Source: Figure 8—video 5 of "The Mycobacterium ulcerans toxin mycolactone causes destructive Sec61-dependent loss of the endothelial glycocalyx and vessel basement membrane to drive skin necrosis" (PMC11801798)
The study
Mycolactone is the toxin made by the bacterium that causes Buruli ulcer. It was already known to block the Sec61 translocon, through which most secreted and many membrane proteins enter the endoplasmic reticulum. The authors study what it does to cultured primary human endothelial cells, including their shape, attachment and migration.

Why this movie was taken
It is one of a set of scratch assays comparing solvent or toxin on uncoated wells with toxin on wells coated with different laminins (basement membrane proteins). Here, human umbilical vein endothelial cells (HUVECs) were seeded on laminin-111, a form not specific to endothelium. The next day a line was scratched through the monolayer and 10 ng/mL mycolactone was added. Single panel, transmitted light, no fluorescent marker, zenCELL Owl incubator microscope. One image every 15 min; the red printed clock runs from 00 min to 23 h 15 min. The file repeats frames. A ruler in µm is printed at the bottom left.

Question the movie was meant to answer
How do toxin-exposed cells on laminin-111 behave at the scratch over time, in movement, shape and attachment?

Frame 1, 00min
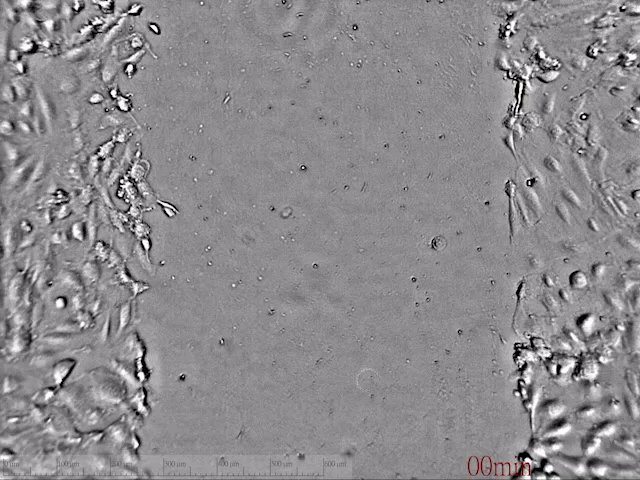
Endothelial cells line blood vessels as a single flat sheet, anchored through integrins to a laminin-rich basement membrane and held to each other by junctions. When the sheet is broken, the cells along the edge normally extend lamellipodia, make new adhesions ahead and release old ones behind, while followers move with them and close the gap. That machinery depends on integrins, junction proteins and matrix proteins that enter the ER through Sec61. With mycolactone blocking that entry, existing copies should be lost by turnover without being replaced, so any defect would probably take hours to appear. Laminin-111 is supplied from outside here, which tests whether a laminin not specific to endothelium can support cells that may no longer make enough of their own matrix.

At time zero the HUVECs have just been wounded and the toxin has barely had time to act. Two banks of mostly flat, spread or elongated cells face each other across a bare gap of roughly 650–700 µm. Clumped, highly refractile cells along both margins are probably torn or rolled up by the scratch, and a few rounded cells sit within the banks. No broad lamellipodia reach into the gap yet, so this is the pre-response baseline.

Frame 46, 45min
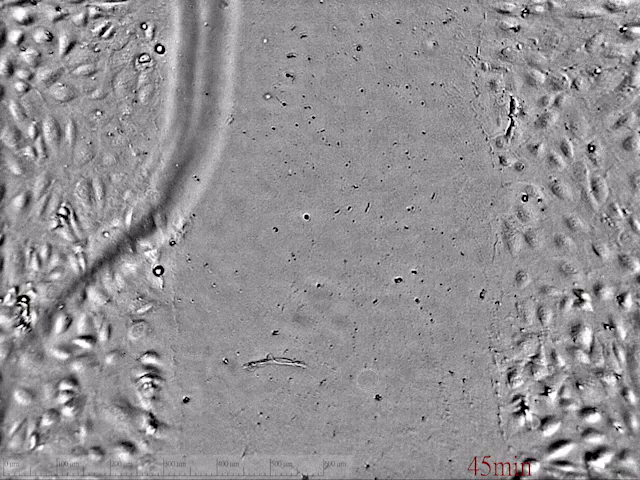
The wounded edge cells are recovering and respreading, so the endothelium starts its wound response with the toxin already present. Most of the refractile clumps along both margins flatten within 15–30 min, which suggests that many of those cells were retracted or rolled back rather than dead. Cells within the banks also change from angular and elongated to flatter and more evenly rounded in outline, as the sheet settles. Thin, faint margins now extend ahead of the cell bodies on both sides, narrowing the gap to roughly 590 µm, although an out-of-focus object hides part of one edge.

These margins are probably actin-driven lamellipodia gripping with integrins already at the surface, a response that needs little new protein. Because cell bodies still lag behind, the advance looks more like spreading than migration. Early spreading is what slow depletion after a Sec61 block would allow; without the solvent control, it cannot show that laminin-111 is helping.

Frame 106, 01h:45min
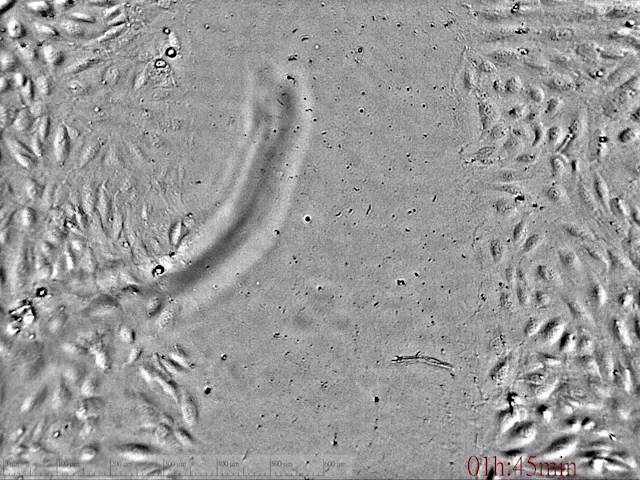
The endothelium is moving from spreading into true migration, because cell bodies now follow their leading margins. On one side, the cells heaped at the lower wound edge loosen over about 45 min into separate, elongated cells angled toward the gap, with bodies some 50–70 µm further forward. On the opposite bank, edge cell bodies advance a few tens of µm behind thin, uneven margins. The gap is now roughly 530–550 µm.

Cells behind both edges also lengthen, some pointing toward the wound and others running along it, so the sheet is rearranging but not yet all polarised one way. Probably actin-driven protrusion is now coupled to adhesion turnover and rear contraction, using integrins already at the surface. Elongation is common in migrating endothelial cells, and under two hours is early for depletion after a Sec61 block, so I would not call it a toxin effect. The cells stay attached: no wave of rounding appears, and the few refractile bodies were mostly there before.

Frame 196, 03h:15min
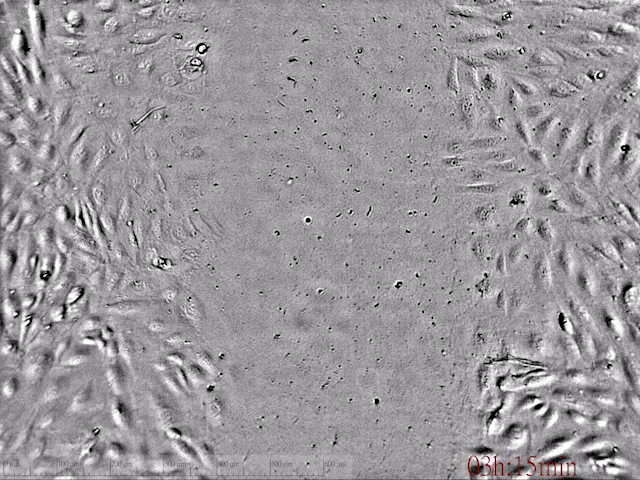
The endothelium keeps migrating at a fairly steady pace. Both fronts advance together, and the gap falls to roughly 450–490 µm, about 20–25 µm per hour on each side. On the upper part of one bank, two refractile bodies move forward with the edge by about 60 µm, probably carried on the cells beneath, while flat edge cells lower down overtake another such body. On the opposite bank, a group of slender cells now points straight into the gap, but the crowded, refractile cells at its lower end lag.

Many cells behind that edge change from compact and oval to spindle-shaped, angled toward or along the wound. Neighbours probably pull on one another through junctions as leaders grip the laminin-111. This elongation could be ordinary migratory polarity or an early toxin effect; without the solvent control I can't separate them. Adhesion still holds, with no wave of rounding, so existing integrins probably still suffice.

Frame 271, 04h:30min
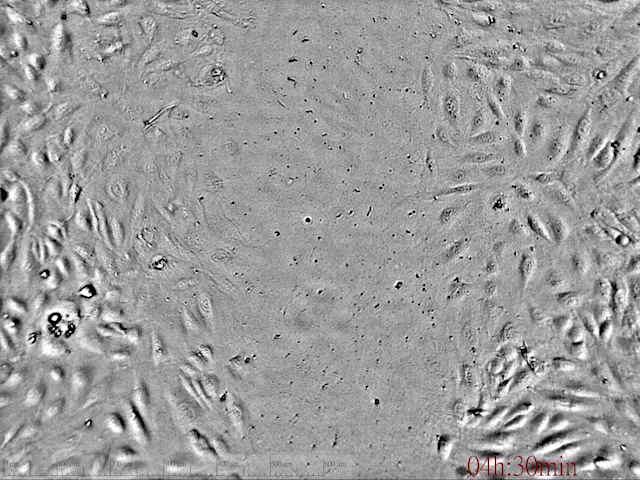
Both fronts keep migrating, perhaps slightly faster: edge cells on each side advance about 30–45 µm in 75 min, leaving a gap of roughly 320–400 µm. The crowded lower edge that lagged now joins in. Its folded, refractile cells separate and flatten into parallel spindles angled toward the wound, with one cell ahead of the rest, so they probably regained grip and traction on the laminin-111. On the opposite bank, broad, thin cells lead, and flat neighbours move past a refractile body that stays put, probably a dead or poorly attached cell.

The endothelium is also dividing already. Well behind the edge that had lagged, three cells become compact and refractile and then paired, one by 03h:30min and two by 04h:15min. The first pair is flattening 15 min later and another by 04h:30min, so daughters can still rebuild adhesions.

Well behind the opposite edge, one cell turns dark and ragged by 03h:30min, then breaks into a cluster of rounded lobes by 04h:30min, which fits apoptotic blebbing. A nearby refractile cell turns ragged, then compact; retraction before mitosis could look the same, so its fate is open. Surrounding cells stay attached.

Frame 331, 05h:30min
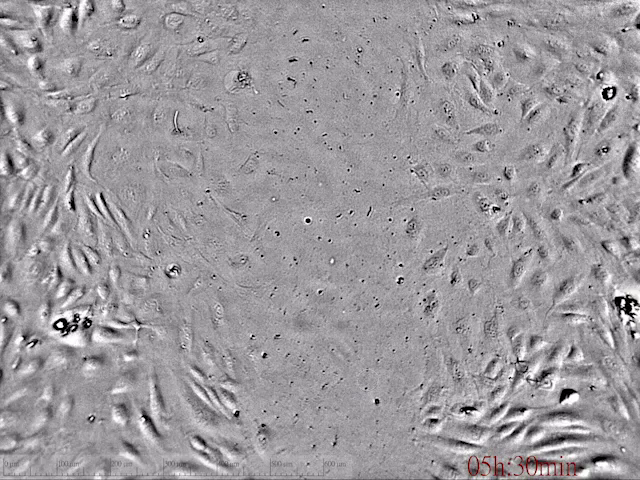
The endothelium keeps dividing while it migrates. At the lower wound edge, one cell rounds up by 05h:00min, splits into two lobes at 05h:15min and settles as two small, flattening bodies. Behind the same front, another cell becomes compact and refractile, then gives two cells lying side by side that flatten. In the opposite bank, the compact cell beside the lobed cluster has become two cells by 05h:00min, so its earlier raggedness was probably retraction before mitosis. Adhesions are loosened for division and rebuilt on the laminin-111. These cells had probably committed to the cycle before toxin exposure, so division does not show that they escape it.

The fronts keep closing, to a gap of roughly 260–330 µm. Leaders on the side with the edge division advance about 45–65 µm, faster than most opposite leaders at 15–35 µm. The refractile body that had stayed put now moves forward with its neighbours, so it probably rides on living cells.

Deep in the faster bank, a dark, ragged cluster appears by 05h:15min. It could be a dying cell or crowded cells pulling in; it neither scatters nor respreads yet. Rounding remains scattered, with no general detachment.

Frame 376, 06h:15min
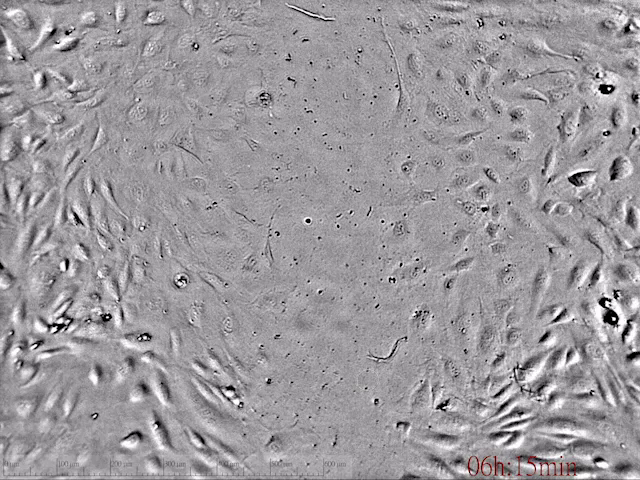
The endothelium keeps dividing and closing the wound together, so its adhesion and cytoskeletal machinery still works six hours into the toxin. In the bank that had led less strongly, a cell behind the front rounds up by 05h:45min, forms two lobes by 06h:00min and is flattening by 06h:15min. In the opposite bank, a refractile rounded cell has become a pair by 05h:45min, and the two respread within about 15 min. Such quick reattachment suggests that enough surface integrin remains to grip the laminin-111.

The gap falls to roughly 210–250 µm. Most leaders advance about 15–30 µm, a few 40–50 µm, now on both sides. Some edge cells are very slender, one stretched along the wound rather than into it; this may be ordinary polarity or early toxin-linked elongation.

The earlier lobed cluster scatters into smaller dark bodies that do not respread, supporting apoptosis. The ragged cluster deep in the other bank instead gathers into two rounded, dark bodies, which death or division could produce. Their neighbours stay attached.

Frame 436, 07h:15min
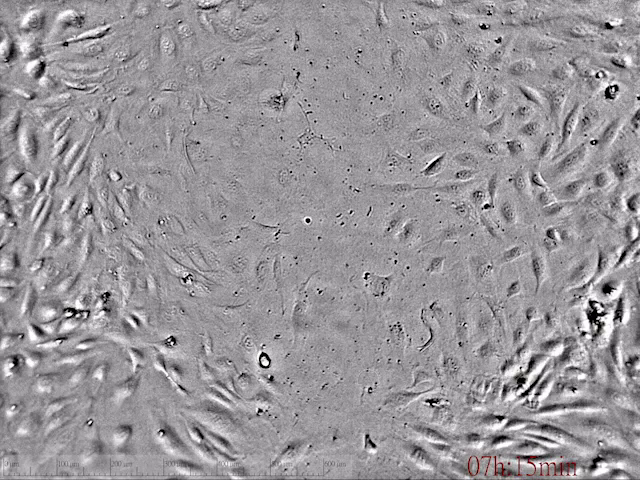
The endothelium is dividing even at its leading front, without losing its overall hold on the laminin-111. In the bank that had been advancing faster, a front cell is rounded by 06h:45min, shows a dark bar across its middle at 07h:00min, probably the metaphase plate, and has become two flattening daughters by 07h:15min. Behind it, another cell is round at 06h:30min and 06h:45min and flat by 07h:00min; a third rounds at 07h:00min and then looks paired. At the opposite front, a cell stays rounded, probably in mitosis. Quick respreading argues against a general adhesion failure at seven hours.

The gap falls to roughly 120–200 µm, narrowest low in the middle, where leaders advance up to about 60–70 µm. One leader is now stretched across some 200 µm, with a thin process reaching into the wound and a long tail behind. Slow rear release would fit, from normal migration or an early toxin effect. The two dark bodies deep in the same bank lose their smooth outline and form a ragged, refractile cluster by 07h:15min, without respreading or scattering, so it remains unclear whether those cells are dying.

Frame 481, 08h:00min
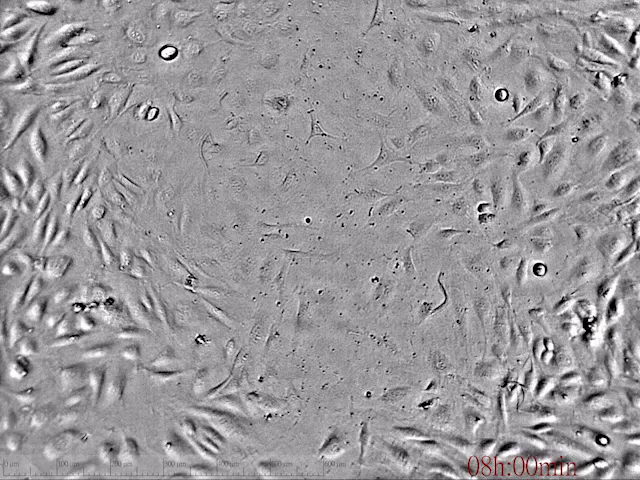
The endothelium is in a burst of division while it nears closure, so adhesion, spindle and cytokinesis machinery still work eight hours into the toxin. A cell near one front rounds up by 07h:30min, is two lobes by 07h:45min and has respread by 08h:00min. In the opposite bank, a flat cell rounds by 07h:30min and looks paired by 08h:00min. Two more pairs have formed behind the first front, and several cells are still rounded. This cluster may reflect partial synchrony from seeding the day before; rounding without respreading would instead suggest detachment.

One dividing cell first looked dark and ragged, then smooth and round, so raggedness alone is weak evidence of death. The ragged cluster deep in the same bank likewise opens into a rosette of pale lobes by 07h:45min, as if its cells are spreading out again.

The gap is roughly 80–130 µm, with a small branched cell inside it. The 200 µm-long leader appears to have shortened as its body moved forward, so its rear can still release. Other leaders are angular and multi-pronged, perhaps searching for direction or showing early toxin-linked shape change.

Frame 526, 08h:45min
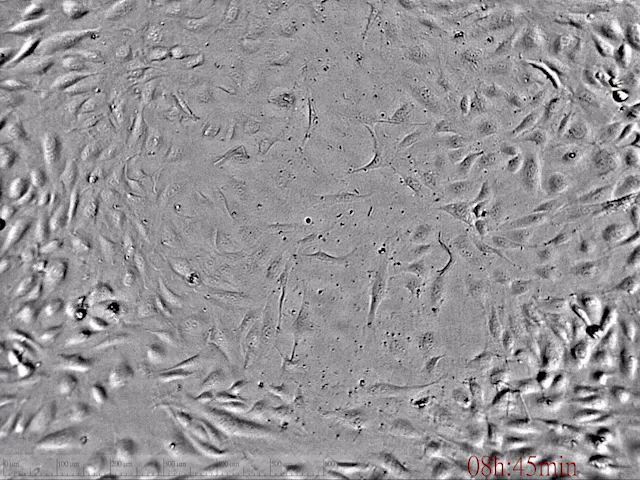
The endothelium completes most of its division burst while single cells cross the last of the wound. In one bank, the cell still round at 08h:00min becomes two lobes by 08h:30min and flat daughters by 08h:45min. In the opposite bank, one rounded cell has already respread, apparently as a pair, by 08h:15min. Two more there divide in sequence, at about 08h:15min and 08h:30min, and flatten within roughly 15 min. Almost all this rounding was therefore mitotic, and grip on laminin-111 still recovers quickly.

The gap is now patchy, roughly 50–110 µm, because the fronts no longer advance as continuous sheets. Slender spindles and a long, curved cell occupy it, several lying along the wound rather than across it. Fewer neighbours to pull on would explain this, as would weakening junctions or early toxin-linked elongation.

The refractile rosette deep in one bank draws out into elongated cells radiating from a dark centre, so most of it was probably viable.

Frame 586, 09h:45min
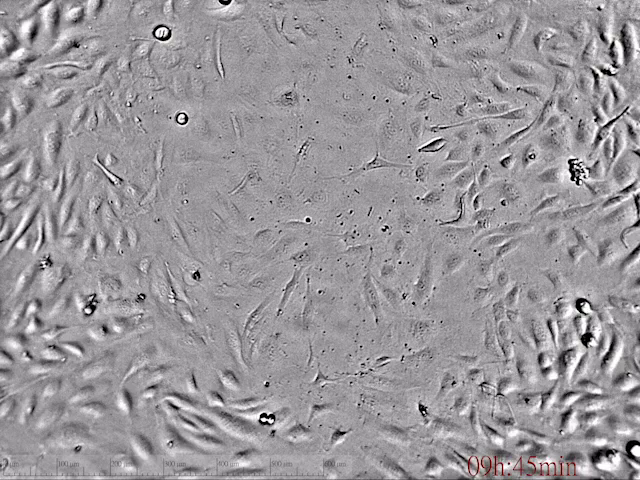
The endothelium is filling the last of the wound with scattered cells while division continues. A cell just behind one front is round by 09h:00min, two lobes by 09h:15min and has respread by 09h:45min. Near the gap, another is round at 09h:15min, two lobes at 09h:30min and flat 15 min later. A third has just split, and other rounded cells in both banks are probably in mitosis. Adhesion to laminin-111 is therefore still rebuilt quickly nearly ten hours into the toxin.

Cells from the two banks now intermingle, leaving only irregular bare patches. Advance slows in the middle: the curved cell becomes three-pronged, with thin processes spanning roughly 150 µm, but barely moves, and a nearby spindle stays put. Opposing pulls could stall them; weakened cell–cell contact or a toxin effect on polarity is equally possible.

Deep in one bank, a flat cell pulls into a dark, many-lobed body between 09h:30min and 09h:45min. Apoptotic blebbing is possible, but ragged retraction has also preceded mitotic rounding in this sheet, so its fate is open. Its neighbours stay flat.

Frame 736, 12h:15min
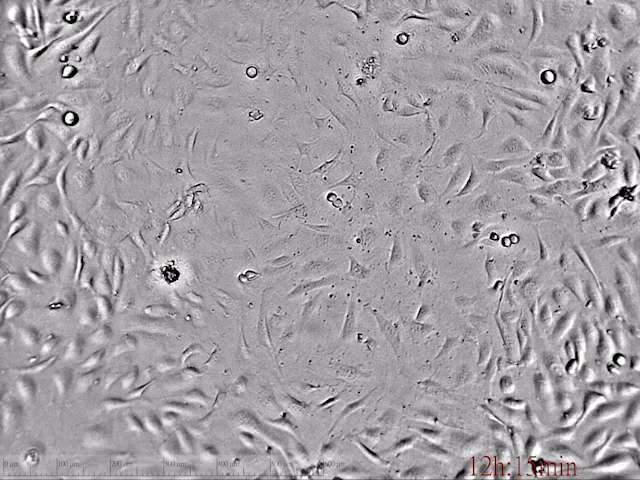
The endothelium has closed the wound only loosely: cells now lie across its whole width and no clear front separates the two banks, but about two-fifths of the middle still looks as featureless as the original bare gap, so it is open or covered by very thin cells. Stellate and slender cells mix there with broad, flat ones, rather than forming a tight cobblestone sheet. Low density, weak junctions or toxin-linked elongation could each explain this; the study's solvent-treated well has a continuous sheet by this time, which favours the toxin, though these are single fields.

Division continues inside the former gap. One cell rounded at 10h:00min is a pair by 10h:30min, and two more, round at 11h:45min, are paired by 12h:15min. Earlier rounded cells respread, so laminin-111 still supports reattachment. Several cells are round now, and whether they flatten will distinguish mitosis from early detachment.

The many-lobed cell deep in one bank is smooth and round by 10h:30min but does not visibly divide, and is ragged again by 11h:30min without respreading; failed mitosis or death would fit. A dark, ragged cell newly seen beside the closed wound remains ambiguous.

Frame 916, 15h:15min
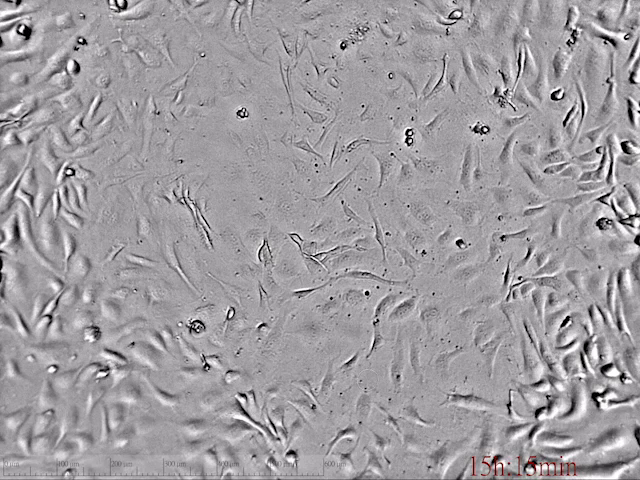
The endothelium keeps its hold on laminin-111, but it narrows inside the closed wound and begins to bunch in the banks. Most cells left rounded at 12h:15min flatten by 12h:45min, including isolated ones and a bright pair near one bank, so those were mitotic, not detaching. Fewer cells are rounded now. Two that round by 14h:30min are clear pairs by 15h:00min, so division still continues.

The former gap has not matured into a tight sheet. Slender cells gather into parallel strands, and one centrally stretches to about 200 µm. The adjacent bank reorganises into spindles, and deep within it refractile cells gather into short chains from about 13h:30min, with hooked cells beside smooth spaces by 14h:15min–15h:15min. Persisting after closure, this is hard to attribute to wound-directed migration. Weakened junctions are plausible: in other endothelial cultures mycolactone lowered VE-cadherin by 8 h and JAM-C by 16 h (PMC8846541). Low density could contribute in the wound, but not in the crowded bank.

The ragged cell beside the wound stays rounded for over two hours, drifting roughly 100 µm before turning granular, so it is probably dying. Such losses remain scattered.

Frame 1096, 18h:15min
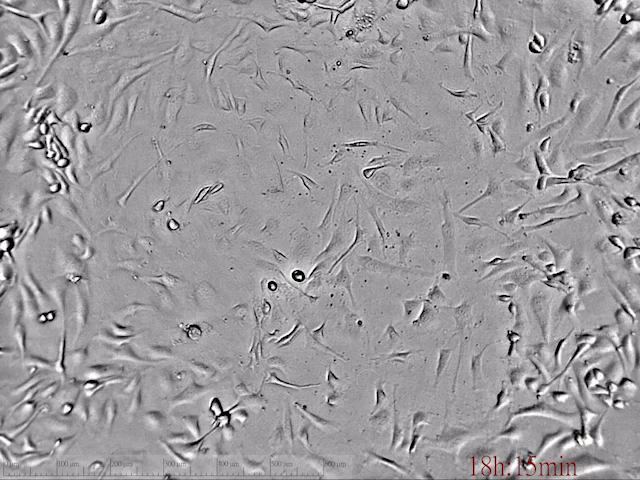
The endothelium keeps its overall attachment to laminin-111, but bunching inside the dense banks spreads and cells there lose spread area. In the lower part of one bank, parallel spindles join the bunching by 15h:45min as chains of refractile cells, most compact at 16h:15min–16h:45min. By 17h:45min–18h:15min, many have re-extended as long, curved or branched cells with smooth, apparently open areas between them, although rounded cells remain. A refractile clump in the opposite bank forms from about 16h:15min and persists. Actomyosin tension probably exceeds local cell–matrix or cell–cell grip, which fits adhesion-protein depletion after the Sec61 block. Crowding alone is a poor explanation, because the dense solvent-treated sheet in the same study stays flat at this time. Partial recovery argues against death of the whole group.

The closed wound remains a loose mix of spindle and stellate cells. One lobed pair flattens by 15h:45min, supporting division. A refractile, lobed body appears centrally at 17h:15min, and two round cells remain there at 18h:15min; whether they respread will separate mitosis from detachment.

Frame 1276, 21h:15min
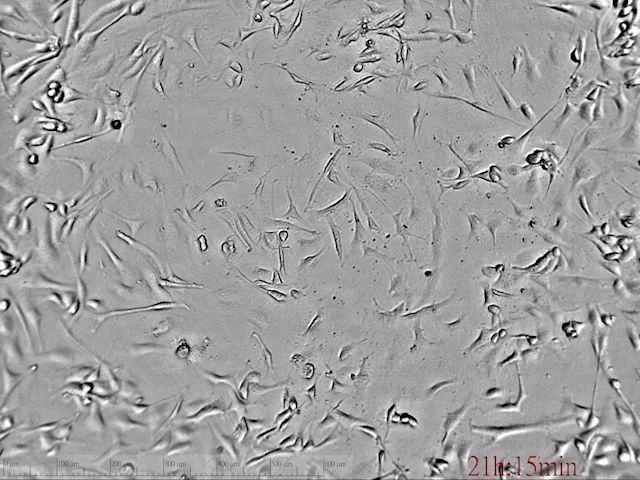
The endothelium is losing cohesion and spread area more widely, but not detaching wholesale. Featureless, apparently open area now makes up about a fifth to a quarter of each bank, against a few per cent at 04h:30min. In the lower part of the bank where spindles had bunched, cells keep regrouping. By 20h:45min–21h:15min they are narrow, hooked or rounded around wider smooth spaces, with thin straight processes about 200 µm long spanning between them. Higher in that bank, cells gather into a compact refractile clump from about 20h:15min. Contractile tension probably now outpulls adhesions and junctions, as depletion after a Sec61 block would predict; the dense solvent-treated sheet in the same study does not open up this way. Very thin cells could still cover the smooth areas.

Laminin-111 still holds many cells. One cell at the upper edge of the former wound rounds by 20h:15min, is a pair at 20h:45min and flattens by 21h:15min. By contrast, the two central round cells stay round through at least 19h:15min. One apparently drifts and becomes lobed, favouring detachment or death over normal mitosis, though I cannot track both with confidence.

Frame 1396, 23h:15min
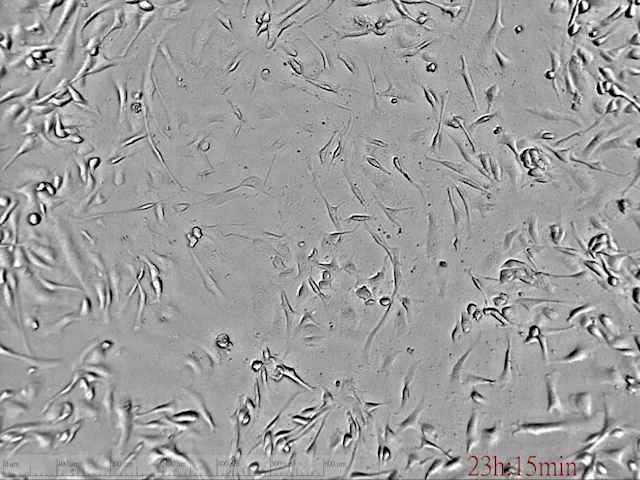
The endothelium ends the movie still largely attached and motile, but as a loose, remodelling network rather than a cohesive sheet. Cells in one bank keep pulling together: the refractile clump loses most of its extended processes and becomes a tight, lobed ball by 23h:15min, while a nearby strand folds into an arch by 22h:15min–22h:45min, then partly loosens. Below them, a long straight process lasts until about 22h:45min and is gone by the end, and a long flat cell shortens from about 220 to 150 µm. Contraction probably overcomes adhesion locally, as depletion after a Sec61 block would predict, though normal rear release could contribute.

The former wound stays occupied by slender and stellate cells, some with very thin processes over 100 µm long. A granular, rounded cell there never respreads and drifts, probably dying or dead.

Laminin-111 is therefore compatible with migration, division and lasting attachment in toxin, but not with a restored cobblestone sheet. The study's solvent-treated well ends as a continuous sheet, whereas its uncoated toxin well shows the same narrowing and bunching. The late shape change thus follows the toxin, and laminin-111 does not visibly prevent it.

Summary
Endothelial cells close a wound by extending lamellipodia, gripping the matrix through integrins and pulling followers along through junctions. Mycolactone blocks Sec61, so these proteins should run down over hours rather than fail at once; in other endothelial cultures VE-cadherin was already lower at 8 h and JAM-C at 16 h (PMC8846541).

At 00min, two HUVEC banks faced a gap of about 650–700 µm. Heaped edge cells respread within 45 min, and cell bodies were following by 01h:45min. The gap fell to about 320–400 µm at 04h:30min and 80–130 µm at 08h:00min. From about 03h:15min, and often between 05h and 12h, cells rounded, divided and reflattened, commonly within 15–30 min, so adhesion could still be rebuilt. The last stretch filled with scattered, slender or stellate cells. By 12h:15min no clear front remained, but about two-fifths of the middle still looked featureless, either open or covered by very thin cells.

No cobblestone sheet followed. Cells narrowed into strands, and from about 13h:30min groups in the banks bunched, partly re-extended and later clumped. Featureless area in the banks rose from a few per cent at 04h:30min to about a fifth or a quarter late on. At 23h:15min most cells were still attached, as a loose network. A few cells probably died.

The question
The movie shows that toxin-exposed cells on laminin-111 migrate, divide and spread across the wound: compare 00min, 04h:30min, 08h:00min and 12h:15min. Attachment largely lasts to 23h:15min, with only scattered cells failing to respread. That fits earlier work in which a similar toxin dose did not significantly reduce endothelial viability at 24–48 h, although about 20% of cells had detached, still alive, by 24 h (PMC4504485). Shape is less well preserved: flat, broad cells at 04h:30min give way to spindles, thin processes and clumps by 23h:15min.

The study's other wells help with cause. The solvent-treated sheet closes by about 10–12 h and stays continuous, with no late bunching. Toxin-treated cells on no coating, laminin-411 or laminin-511 also narrow and bunch. The late change therefore follows the toxin rather than wounding or crowding alone, and laminin-111 does not visibly prevent it. Whether it speeds closure is not settled, because each well is one field with a different wound. Early elongation may still be migratory, and transmitted light does not show junctions or integrins.

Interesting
1. Division was visible from about 03h:15min and frequent to 12h, then seemed rarer. Cells already committed to the cycle may finish, while Sec61 block or recovering density stops new entry. The divisions are clear; their decline was not counted and its cause is uncertain. EdU pulses and a FUCCI cell-cycle reporter, with solvent controls, would test this.

2. Late bunching was most obvious in the dense banks, not the sparse former wound, yet the dense solvent-treated sheet did not bunch. Crowding alone is therefore not enough: shared tension may outpull adhesions only once the toxin has weakened them, whereas isolated cells simply thin. I am moderately sure of the location, less of the mechanism. Traction-force imaging, graded seeding densities and a myosin inhibitor such as blebbistatin would test it.

3. Dark, ragged or lobed cells had different fates. One at 07h:30min rounded and divided, and a ragged cluster from 05h:15min opened into spread cells by 08h:45min. Another became round at 10h:30min, then ragged again without respreading, and one beside the wound stayed round and turned granular. Raggedness may thus accompany mitotic entry as well as death, so counting deaths by shape could mislead. Tracking in crowded areas is imperfect. A caspase-3/7 reporter with labelled histone would separate these fates.

